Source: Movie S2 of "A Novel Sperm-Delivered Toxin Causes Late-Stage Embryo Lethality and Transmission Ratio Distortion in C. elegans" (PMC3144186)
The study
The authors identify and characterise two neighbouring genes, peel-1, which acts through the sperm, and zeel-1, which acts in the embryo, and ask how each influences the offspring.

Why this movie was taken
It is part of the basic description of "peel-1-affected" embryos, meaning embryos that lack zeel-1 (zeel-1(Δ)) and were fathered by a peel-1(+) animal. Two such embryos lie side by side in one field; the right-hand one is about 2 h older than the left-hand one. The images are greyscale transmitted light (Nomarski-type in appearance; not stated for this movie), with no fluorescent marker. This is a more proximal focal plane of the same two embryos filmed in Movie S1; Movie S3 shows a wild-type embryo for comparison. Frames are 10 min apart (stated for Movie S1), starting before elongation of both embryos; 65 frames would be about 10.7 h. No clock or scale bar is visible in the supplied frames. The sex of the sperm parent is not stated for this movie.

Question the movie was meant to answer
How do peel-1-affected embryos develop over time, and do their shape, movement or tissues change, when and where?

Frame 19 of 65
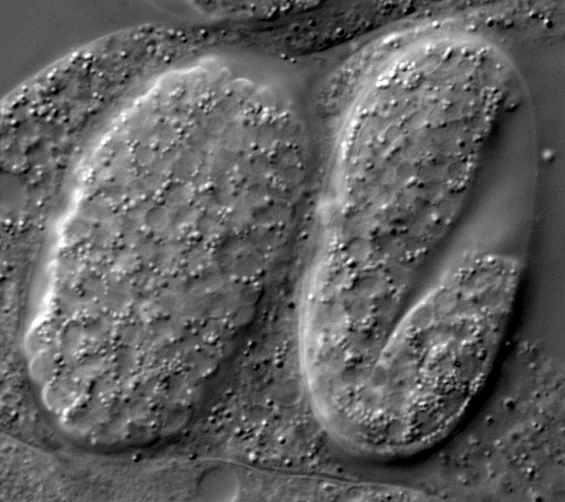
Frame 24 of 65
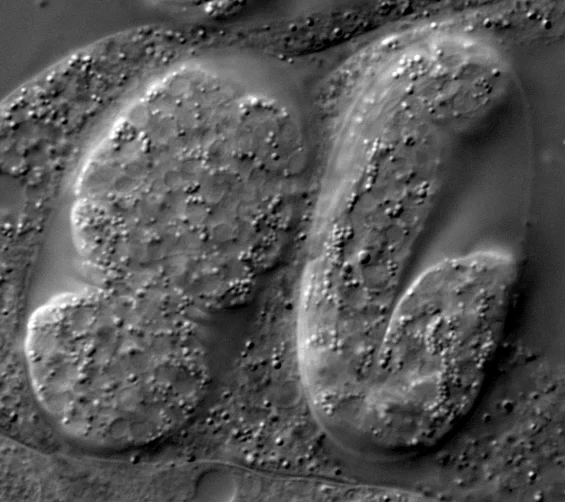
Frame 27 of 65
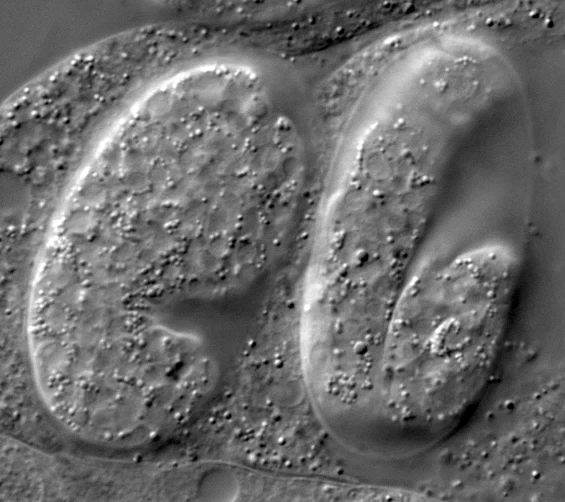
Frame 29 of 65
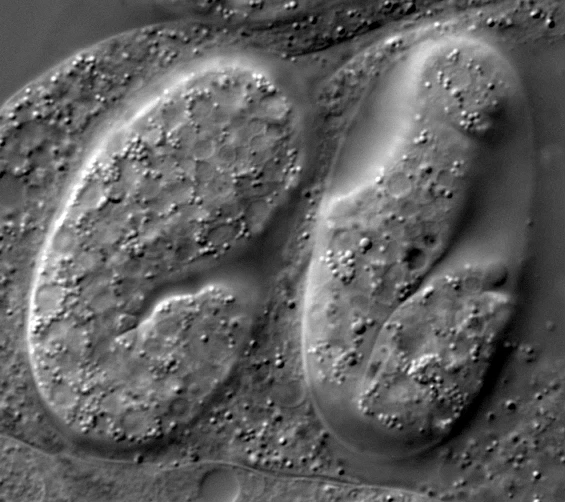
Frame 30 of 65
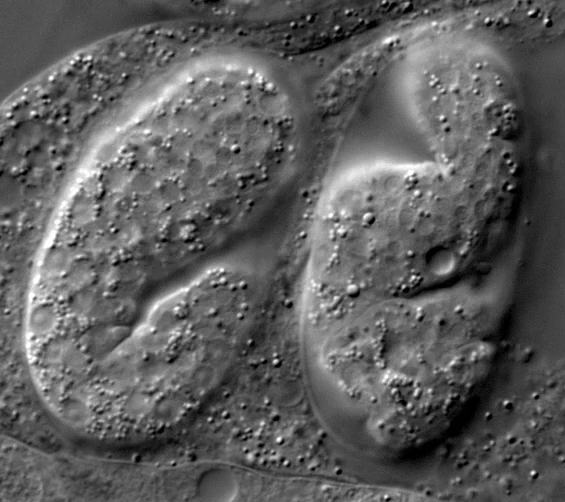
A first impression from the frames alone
Affected embryos lose length they had already gained. Seen: the older tail tip slips back after frame 17 and its rear bend leaves the shell around frames 24 to 26, opening a fluid gap. The younger tail goes from a long taper in frames 32 to 35 to a blunt lobe by 43, with a similar rear gap from about frame 41. Earlier notes report the same shortening in a second plane. Established: normal embryos stabilise each gain in length by remodelling epidermal actin, and embryos lacking spectrin together with PAK-1 retract when muscles contract. Here posture is almost frozen by the end, so inference favours passive recoil of an unlocked epidermis, loss of internal pressure through leaks, or a brief early muscle pull. This is more specific than simple arrest.

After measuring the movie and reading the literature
Poisoned worm embryos stretch, then bunch back
In two of two filmed worm embryos poisoned by a sperm toxin, the body grew to about twice its starting length and then bunched back from the end of its shell, leaving a thin tail, a change the original authors already describe and attribute to muscle coming loose from skin.

First, what is missing. Body length along the midline could not be measured, because the tail leaves each focal plane. Nothing in these movies shows muscle, actin or tension, and frames 10 minutes apart cannot show twitching. Cause is therefore untested here, and the sample is two embryos.

C. elegans embryos lengthen first by squeezing of the epidermis, then by muscle pulling on it. Embryos poisoned by PEEL-1 stop between the two steps. The reader proposed that they also lose length already gained.

In 2 of 2 embryos, in both planes, the rear bend leaves the shell after arrest: at about frame 22-24 in the older and 38-40 in the younger on three of three lines each in Movie S1. In the younger the gap reaches about 49 px, a tenth of the shell. One wild-type embryo stays close to its pole. Drift and repeated frames are excluded.

Several measurements go against simple shortening. In the movie cited, the older tail arm does not shorten; it shortens only in the other plane, where a thin tail later runs up the shell. The younger 'blunt lobe' is partly a plane effect, as its thin tail still reaches the head in Movie S1. The gap partly re-closes in the younger, and in the older closes on one side while staying open on the other, so some of it is the body swinging. The safe statement is that the bulk draws away from the pole and the tail thins.

The best explanation is the authors' own: muscle detaching from a failing epidermis. Their stains show muscle displaced at that bend and attachments missing there. One picture of a paralysed, epidermis-rescued embryo keeps a fuller form. Passive epidermal recoil may contribute. Leaks are an unlikely trigger, since the gap precedes the first clear bleb in 2 of 2 embryos, though only by about 40-60 minutes.

The finding is in print. The paper says the bulk 'compresses inward' and the tail thins, and that the embryo 'has shortened longitudinally'. Its Figures 5, S6 and S8 add leakage timing, rescue and heat-shock embryos but no length curve. Related retraction is known in eps-8 embryos. What remains is minor: the order of gap and leak, and the partial re-closing. Since PEEL-1 forms a cation channel, sustained muscle contraction is conceivable but unsupported by anything seen here.

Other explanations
1. Passive recoil of an unlocked epidermis (about 15% as main cause). For: laser-cut wild-type embryos shorten, so elongated embryos store recoil; an elastic model treats spc-1 pak-1 retraction as lost pre-stretch. Against: no actin or spectrin evidence here. Untested.
2. Tilt, roll or swing in the shell (about 10% for the whole effect). For: explains much of the S2 tail change and part of the older gap, which closes on one side. Against: the younger gap is on 3 of 3 lines and in both planes.
3. Pressure loss through leaks as initiator (about 7%). Against: gap precedes the first clear bleb in 2 of 2 embryos: older f22-24 versus f28; younger f38-40 versus head blebs at f44. For: margins are only about 40-60 min, two planes can miss small leaks, and a bead at the younger tail tip at f41-42 (read as tail, not bleb) is ambiguous.
4. Paralysis alone (about 3%). Against: unc-112 embryos are described as arresting at 2-fold; Fig 4H.
5. Drift or file artefact: excluded.

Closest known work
Nearest: PMC3144186 (source, opened in passages): same embryos, same shortening and tail thinning, same cause proposed. Left as new: only the order gap-before-bleb in two embryos and the partial re-closing.
PMC2553197 (opened in passages): eps-8(jc36) embryos elongate to 2.5-3-fold then partly retract; they move vigorously first, unlike these.
PMC5769628 (opened in passages): fbn-1; noah-1(RNAi) embryos do not roll, attachments break near 2-fold and embryos rupture; matrix cause.
PMC11189629 (opened in passages): model of pak-1 retraction and unc-112 arrest, citing Lardennois 2019, which I did not open.
PMC8551626 (opened in passages): body retraction after laser cutting; different toxin.
PMC12136403 (opened in passages): PEEL-1 with PMPL-1 forms a cation channel and swells cells; no embryo length.

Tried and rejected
Smooth-area measure at the pole: worked for the younger embryo (at most 0.14 at f9-40, 0.56-0.68 at f45-50), weak for the older (about 0.1 rising to about 0.25), unusable in wild type because the box included background; the wild-type kymograph was used instead. Automatic edge trace in the older embryo: too noisy, and single outliers in the younger (f40 reads 69). Full midline tracing: not possible, as the tail leaves each plane. Literature searches did not return the primary spectrin/PAK-1 or myotactin papers.

